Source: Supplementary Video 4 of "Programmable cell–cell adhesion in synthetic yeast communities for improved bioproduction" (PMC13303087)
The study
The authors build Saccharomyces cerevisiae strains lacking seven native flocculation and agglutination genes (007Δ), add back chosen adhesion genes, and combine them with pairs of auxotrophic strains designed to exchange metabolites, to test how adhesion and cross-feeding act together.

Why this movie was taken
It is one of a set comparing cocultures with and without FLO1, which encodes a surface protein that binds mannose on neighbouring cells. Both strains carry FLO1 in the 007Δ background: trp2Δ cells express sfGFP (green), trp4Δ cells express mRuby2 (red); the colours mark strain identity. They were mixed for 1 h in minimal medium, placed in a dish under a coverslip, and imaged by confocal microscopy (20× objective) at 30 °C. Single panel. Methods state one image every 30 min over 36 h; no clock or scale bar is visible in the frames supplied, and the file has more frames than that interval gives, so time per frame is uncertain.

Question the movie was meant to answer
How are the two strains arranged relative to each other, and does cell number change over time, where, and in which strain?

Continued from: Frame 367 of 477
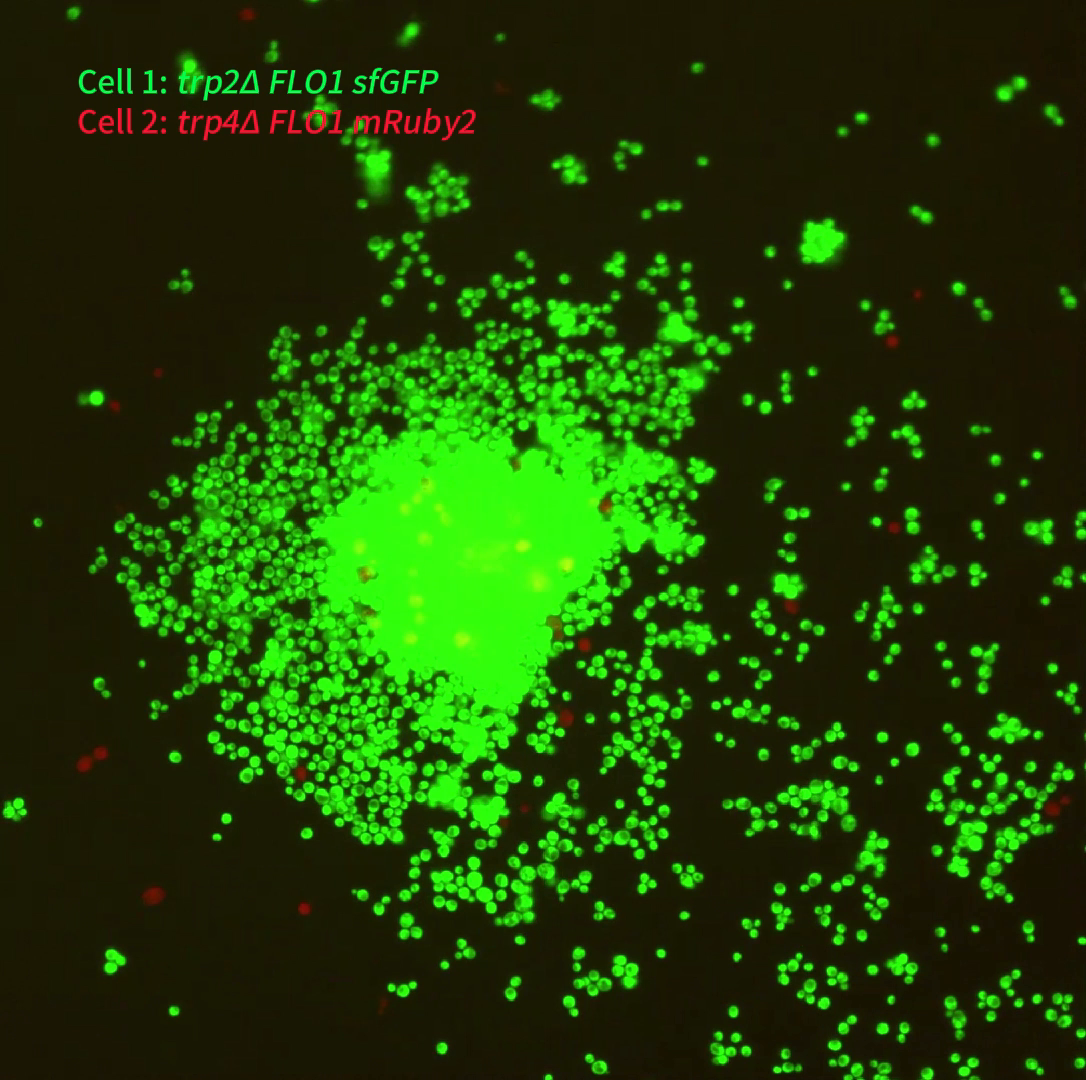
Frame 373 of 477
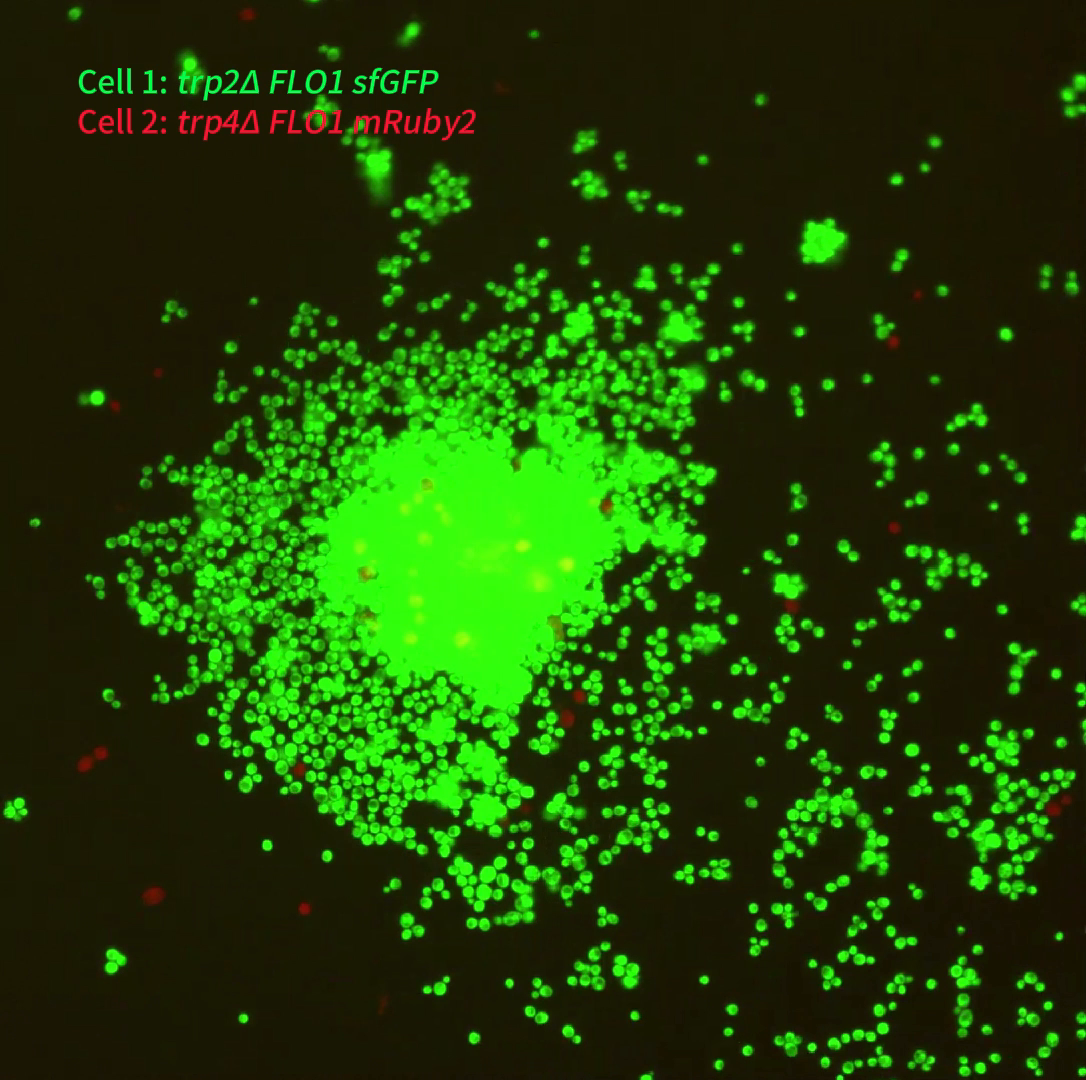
The loose trp2Δ cells are being carried around a fixed floc, again without clear growth. Isolated sfGFP cells and small groups on opposite sides of the floc, and those above it, drift broadly the same way. The upper-left halo pulls in toward the core, while outer groups move away from it, strengthening the case for a current over growth pressure.

One trp2Δ clump opens into a ring around empty medium. With no trp4Δ cell at its centre, the ring gives no sign of organisation around a feeder and probably reflects local flow pulling weak contacts apart.

A trp4Δ cell just off the core moves farther out and ends near another mRuby2 cell that stays put; two cells with the same block cannot complement each other. Neither divides, nor does the pair whose trp2Δ neighbours shift again.

The core, the tight distant clump and the trp2Δ clump with its long-standing trp4Δ neighbour stay in place, and anchored small groups gain no obvious cells, consistent with slowed growth there.

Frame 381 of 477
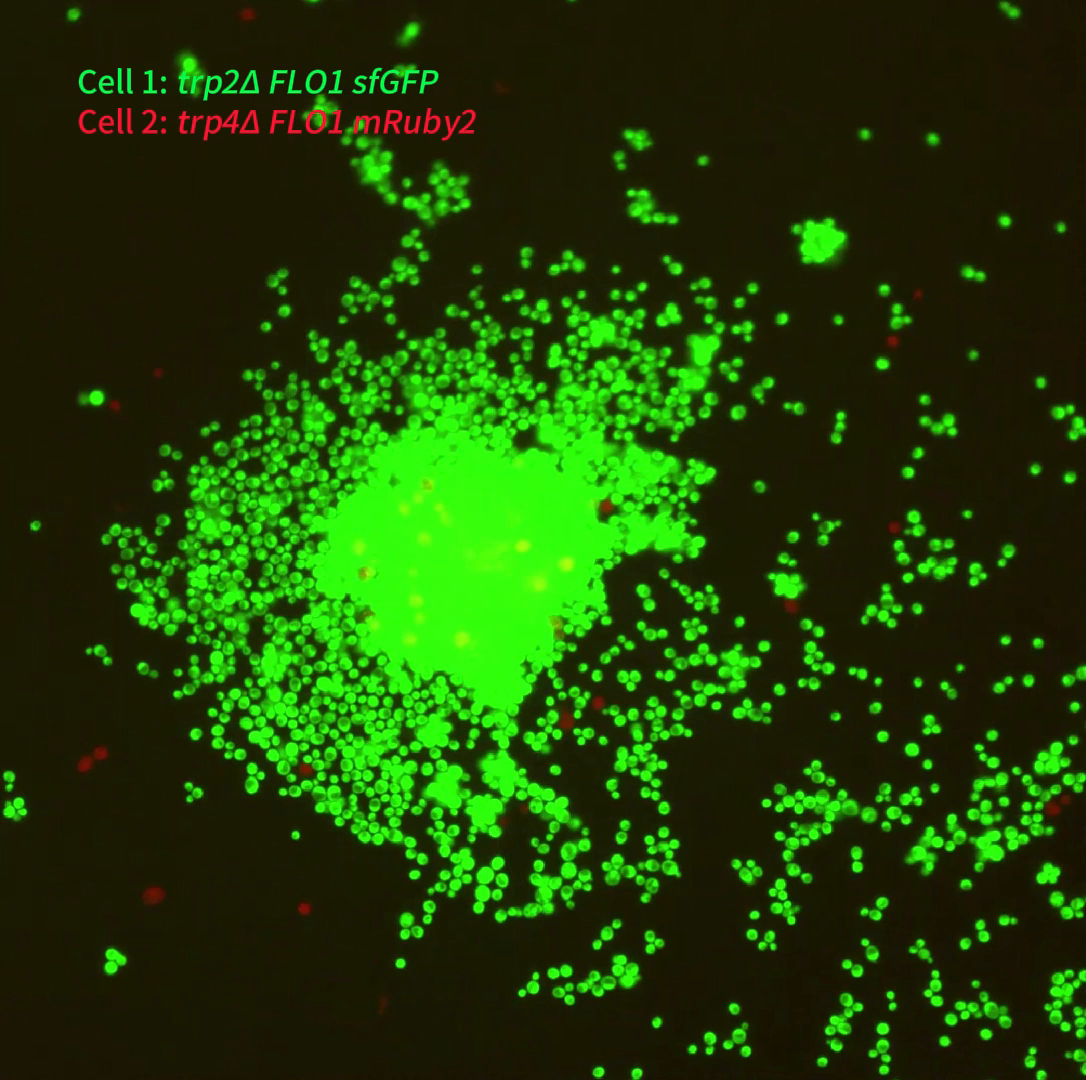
Fluid movement continues to rearrange the trp2Δ halo around a floc that stays put, and neither strain clearly adds cells. Loose sfGFP cells on opposite sides of the floc again drift the same way: some on the near side approach it, while some beyond it leave the field. Lost cells therefore cannot be read as death, nor arrivals as births.

The trp2Δ ring did not last. Its lower and outer arcs disperse and the rest collapses into a compact group with a trailing string, which supports flow rather than organisation. Above the floc, a blurred sfGFP clump resolves into single cells, probably because stacked cells slump or settle into the focal plane.

More trp2Δ cells now crowd beside the trp4Δ pair, yet the pair stays fixed and undivided. One of the mRuby2 cells just off the core shifts outward, while its neighbour holds. Near the core margin, at least one trp4Δ cell becomes harder to see under shifting sfGFP cells, so it is covered, not necessarily lost. Small anchored trp2Δ groups still gain no obvious cells.

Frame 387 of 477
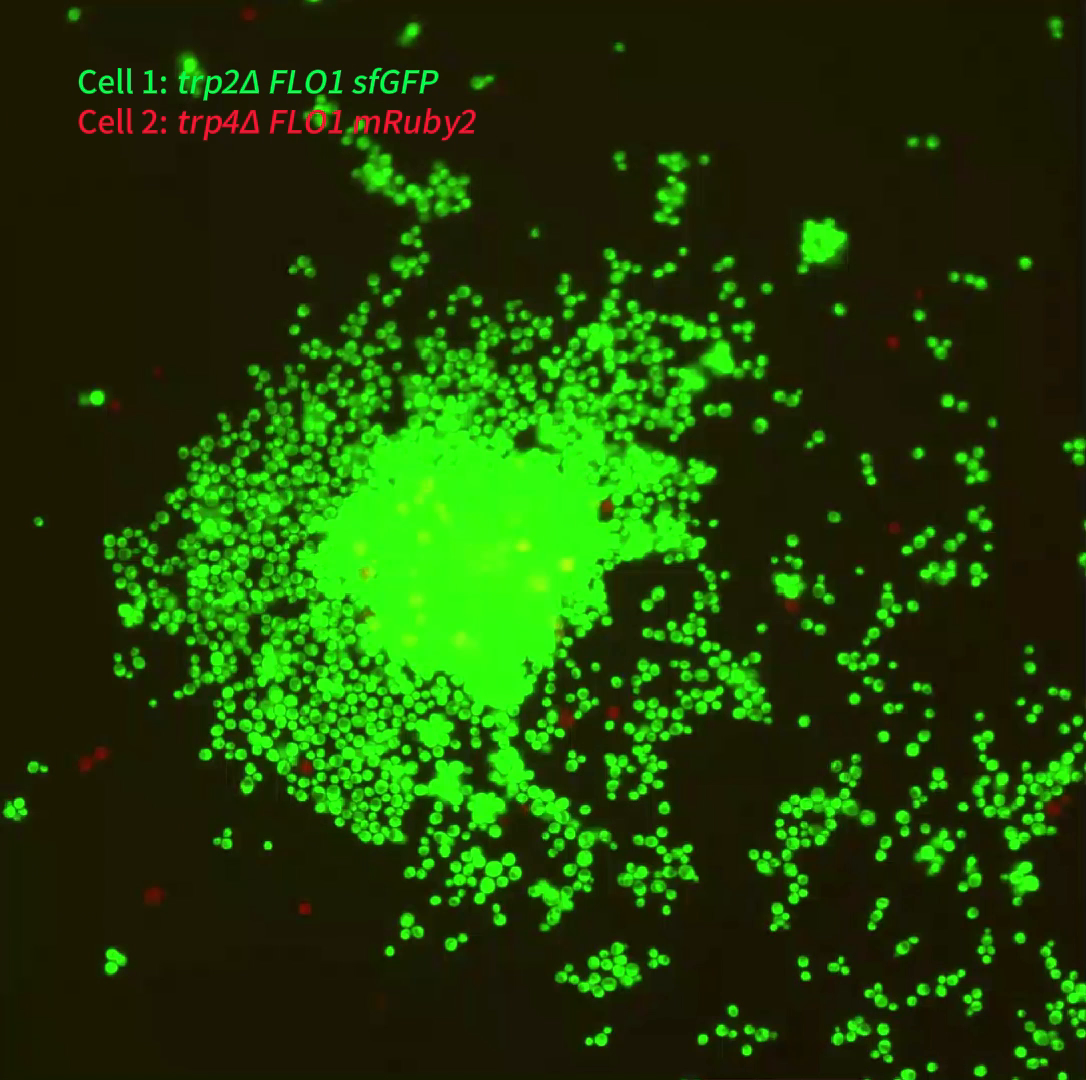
Loose trp2Δ cells continue to drift past the anchored floc, with no clear growth in either strain. The left halo margin shifts inward, while sfGFP groups above and to the right move broadly the same way, some leaving the field. The halo therefore pulls in on one side and thins on the other, as uneven flow would produce.

The compact trp2Δ group reopens into an arc, a string below the floc gathers into a clump, and another clump pulls away from the group around the trp4Δ pair. Such reversals suggest that Flo1 contacts among these cells are often too weak or too few to resist flow.

The shrunken cell of that pair is fainter still but remains visible beside its sfGFP neighbours, so it is failing rather than covered; its partner keeps its size. The mobile mRuby2 cell just off the core moves outward, undivided. The trp2Δ clump with its long-standing trp4Δ neighbour holds. The tight distant clump has one extra cell at its edge, which could be captured, newly divided or newly exposed, while small anchored groups add none.

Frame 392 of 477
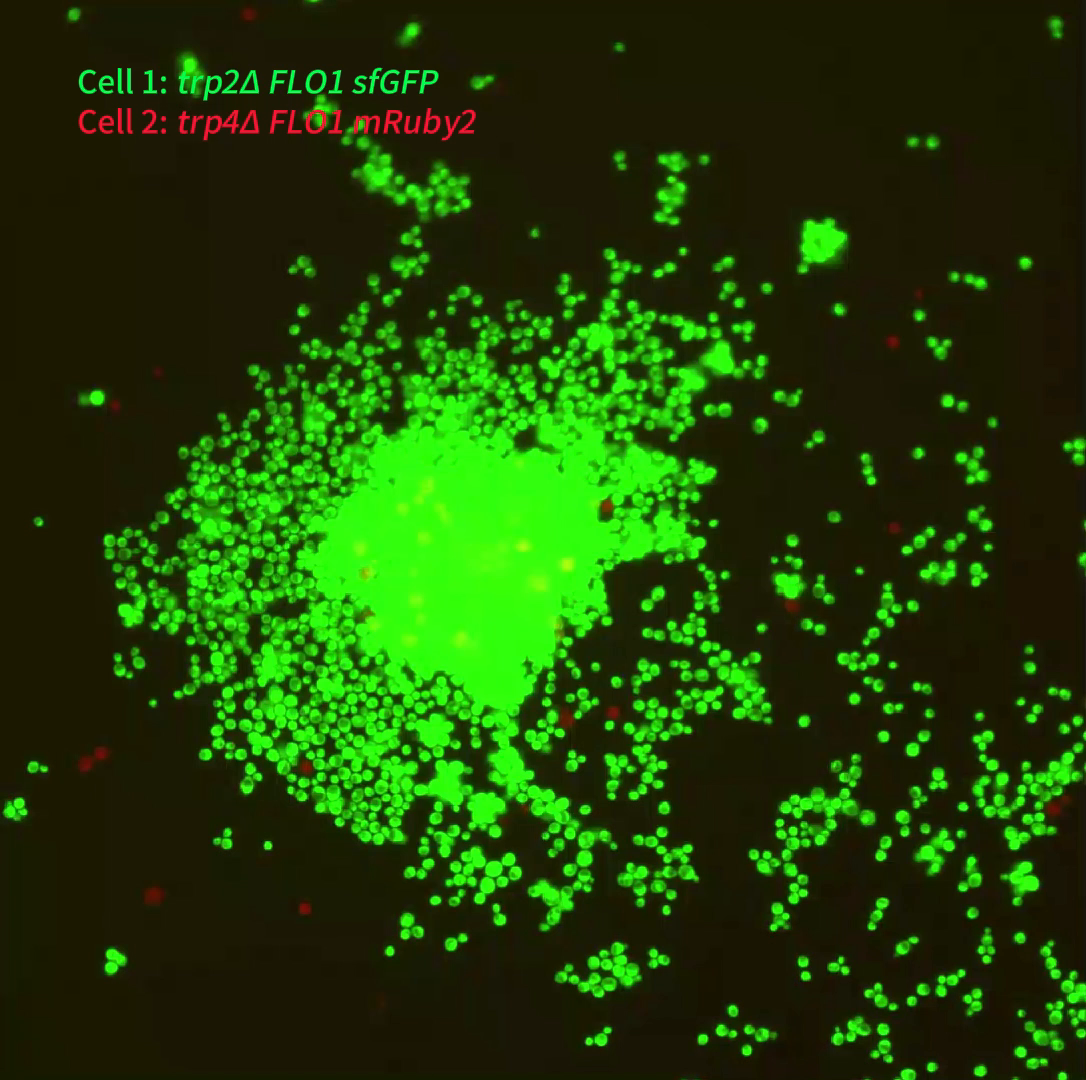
Neither strain visibly grows, divides or moves. The packed trp2Δ core, its loose halo and the open arc of sfGFP cells in the outer field all keep the same cells in the same places, as do the trp4Δ cells at the core margin and beside trp2Δ clumps. Because even unattached cells that had been drifting match exactly, this is most likely one recorded image being held. The stillness therefore does not show that the current has stopped, that Flo1 has secured the halo or that growth has ended.

Spreading 36 h of half-hourly images evenly over this file would give six or seven frames per image, close to the spacing of the recent jumps. If so, each recent rearrangement probably took about half an hour, so a slow drift would be enough. Half an hour is also shorter than a typical yeast division in minimal medium, so a single step without new cells says little about whether trp2Δ growth has slowed.

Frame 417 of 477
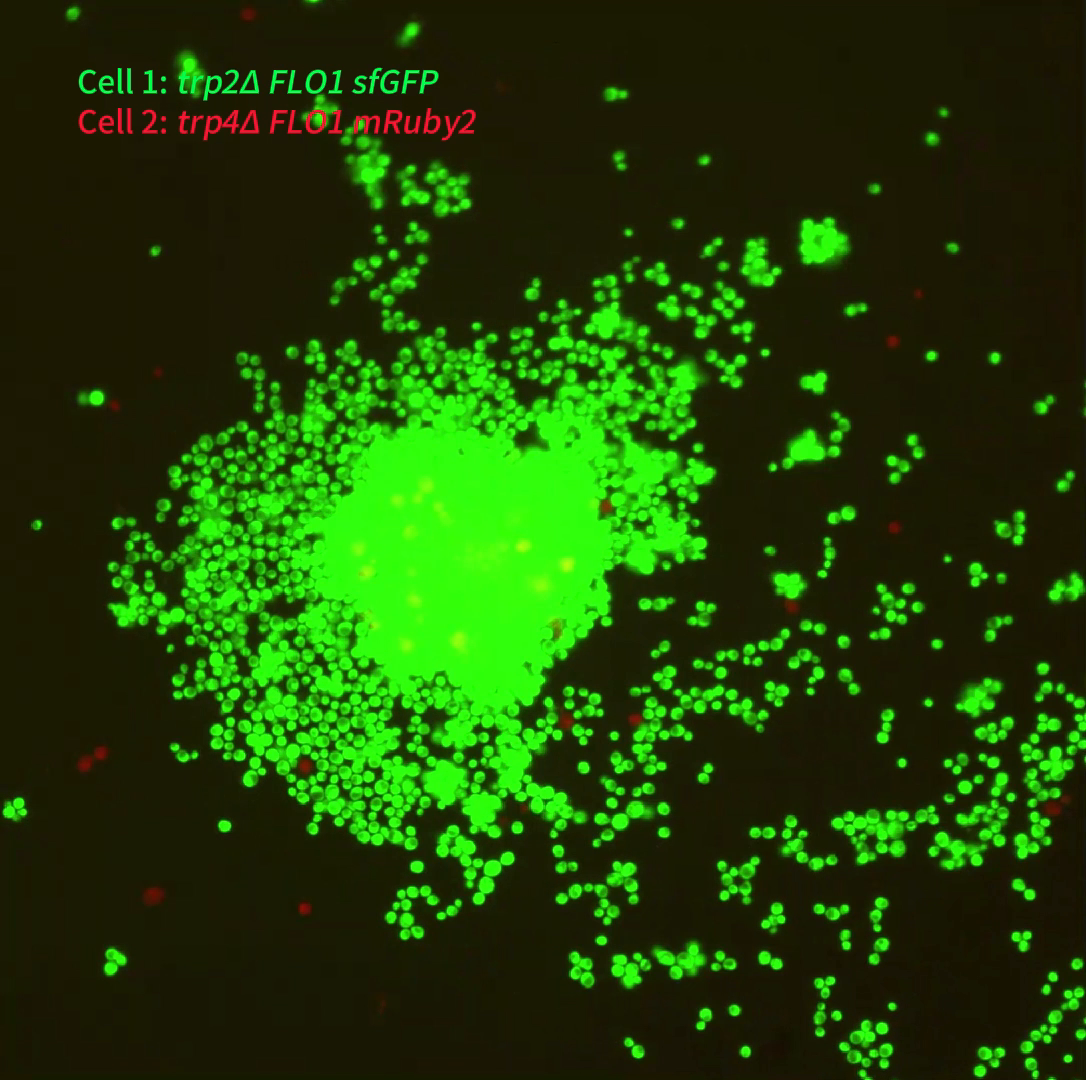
The current keeps stripping loose trp2Δ cells from the floc's far side, and it now shows how adhesion depends on the number of contacts. Two thick sfGFP clumps leave the halo and travel away almost intact, while the single-layered arc beside them folds, merges with neighbours and strings out. A cell in a thick clump probably has enough Flo1 bonds to resist shear; one in a flat group has only a few. The core and the trp2Δ clump with its long-standing trp4Δ neighbour stay fixed.

The shrunken cell of the trp4Δ pair stays small and faint beside its larger partner and shows no recovery. No trp4Δ cell clearly divides, and one just off the core drifts farther out. The extra sfGFP cell on the tight distant clump is gone, so it was probably a passing contact.

The cells shift five times here, about 2.5 h at half-hourly imaging. Anchored trp2Δ groups still add no obvious cells, strengthening the case for slowed division there.

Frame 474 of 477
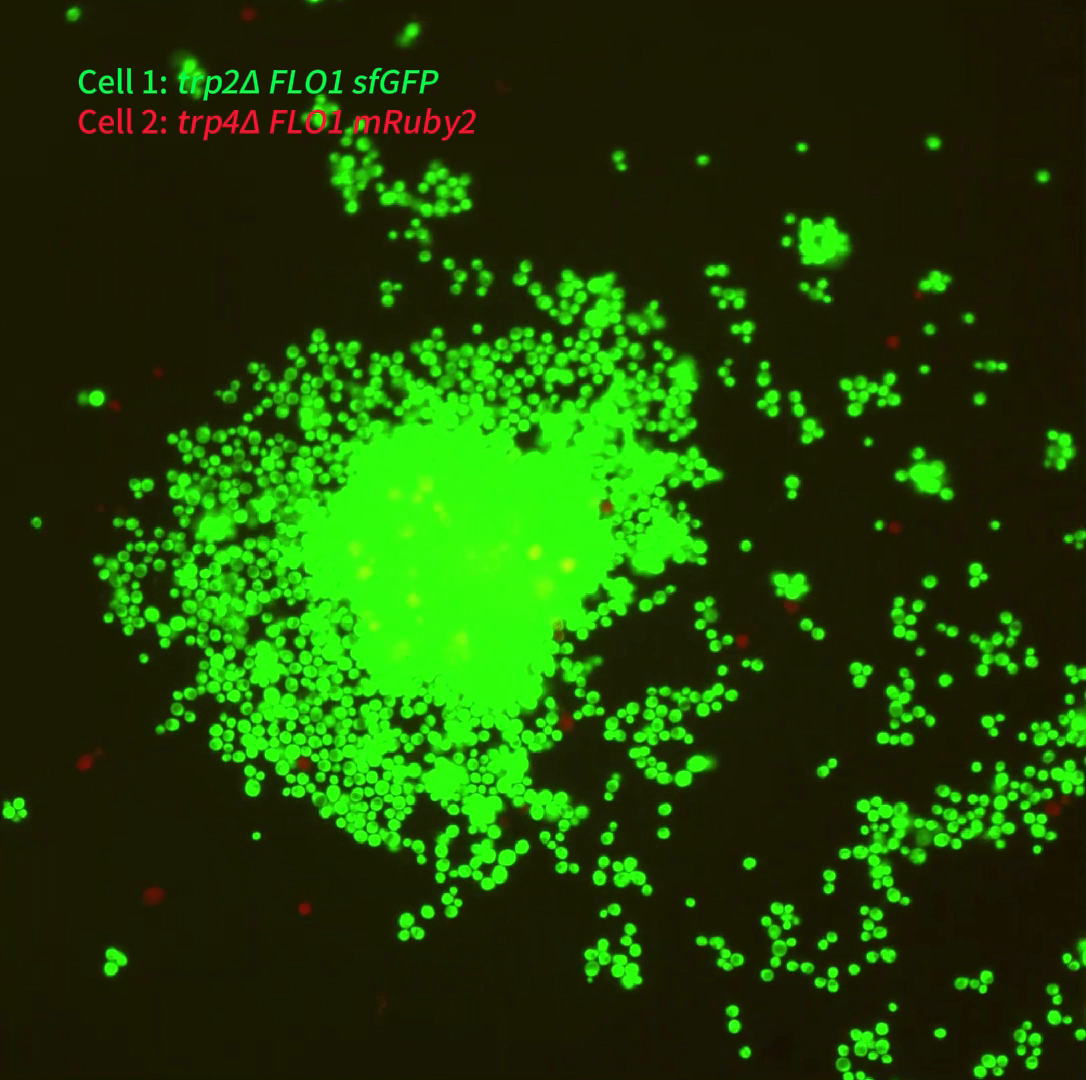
The community ends dominated by trp2Δ, with the trp4Δ cells undivided and some failing, so Flo1 contact has not produced visible two-way growth. One of a second trp4Δ pair, left of the floc, shrinks and loses about half its mRuby2 between two images, while its attached partner stays bright. Defocus or general bleaching would not pick out one cell, so it probably lost its contents or died.

Small anchored trp2Δ groups gain no obvious cells over about 4.5 h at half-hourly imaging. That is long enough for many yeast to divide, so division there has probably nearly stopped through limited anthranilate or another nutrient, although their cells are still slightly larger or brighter at the end. The sfGFP core thickens slightly toward the halo's near side, by local division, cell swelling or flow packing loose cells against it.

The current snaps a branch off the upper halo and thins the string of cells leading to the clump above. One drifting thick trp2Δ clump stops and then stays put while smaller groups pass it, so it has probably stuck to the dish; detachment can be reversed.

An mRuby2 cell near the core lingers, then is carried outward. The trp4Δ cell with the long-standing trp2Δ neighbour remains single, so lasting contact probably returns too little tryptophan.

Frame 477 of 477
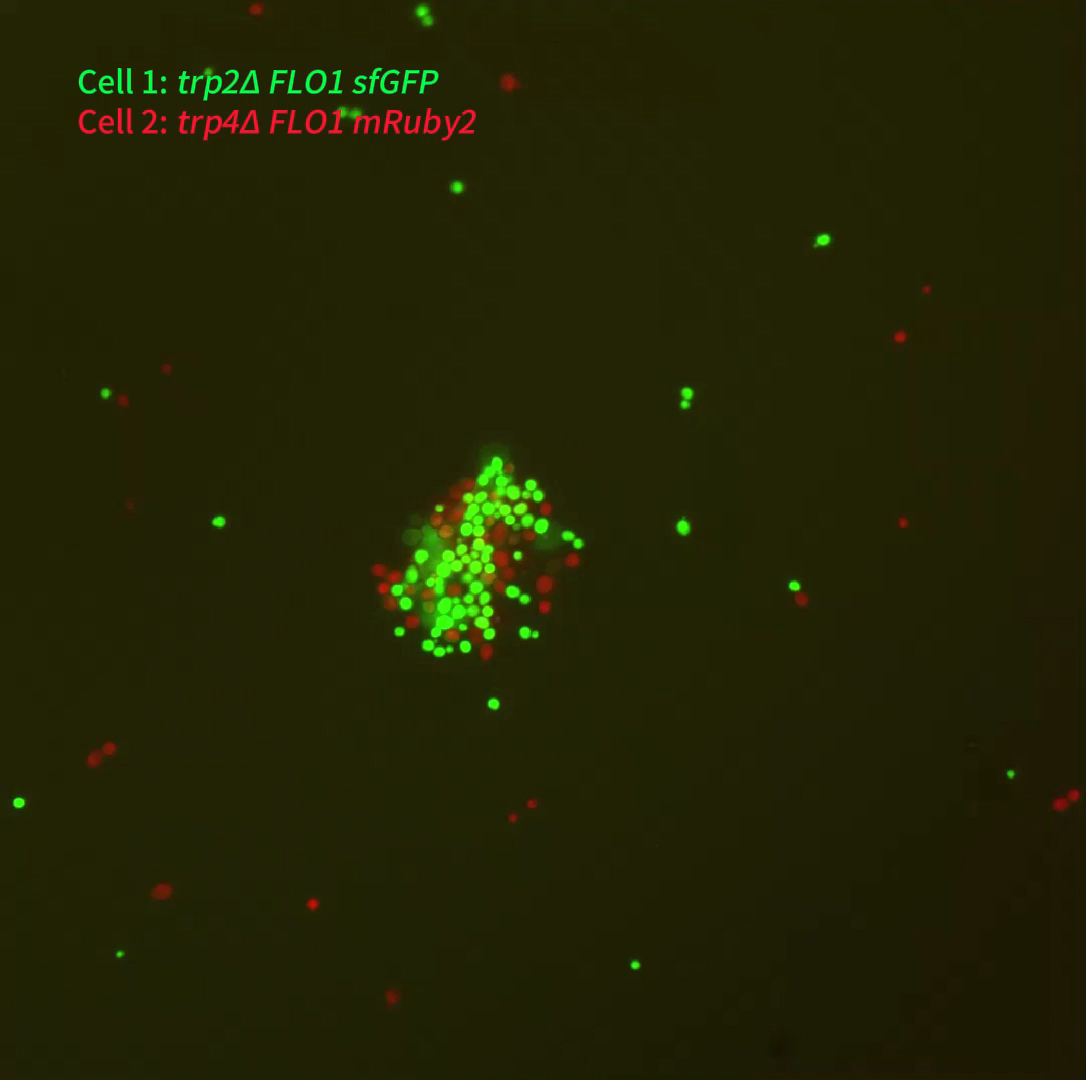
The community has not collapsed: this last image matches the starting arrangement, with the same mixed floc and scattered cells, so the movie has almost certainly looped. No biological process would remove thousands of cells and restore the original ones to place.

The return allows a direct start-to-end comparison. Many lone trp4Δ cells lie in nearly the same relative positions at both ends and never become colonies, whereas trp2Δ cells expand enormously. Where the tight distant clump ends, the start shows one sfGFP cell with a small partner, so that clump is probably largely clonal. It grew larger than the trp2Δ group of the mixed pair, though that group may have lost cells. Anthranilate reaching trp2Δ cells through the medium, with little tryptophan returned, still fits best.

The trp4Δ cells end in two states. Most lone ones keep their shape but are somewhat fainter than at the start, through bleaching or reduced mRuby2 synthesis. A few are shrunken remnants where the start shows full cells, including one member of each of two pairs whose partners remain; these probably died. The block in trp4Δ therefore seems to end in slow loss of cells, not only a pause.

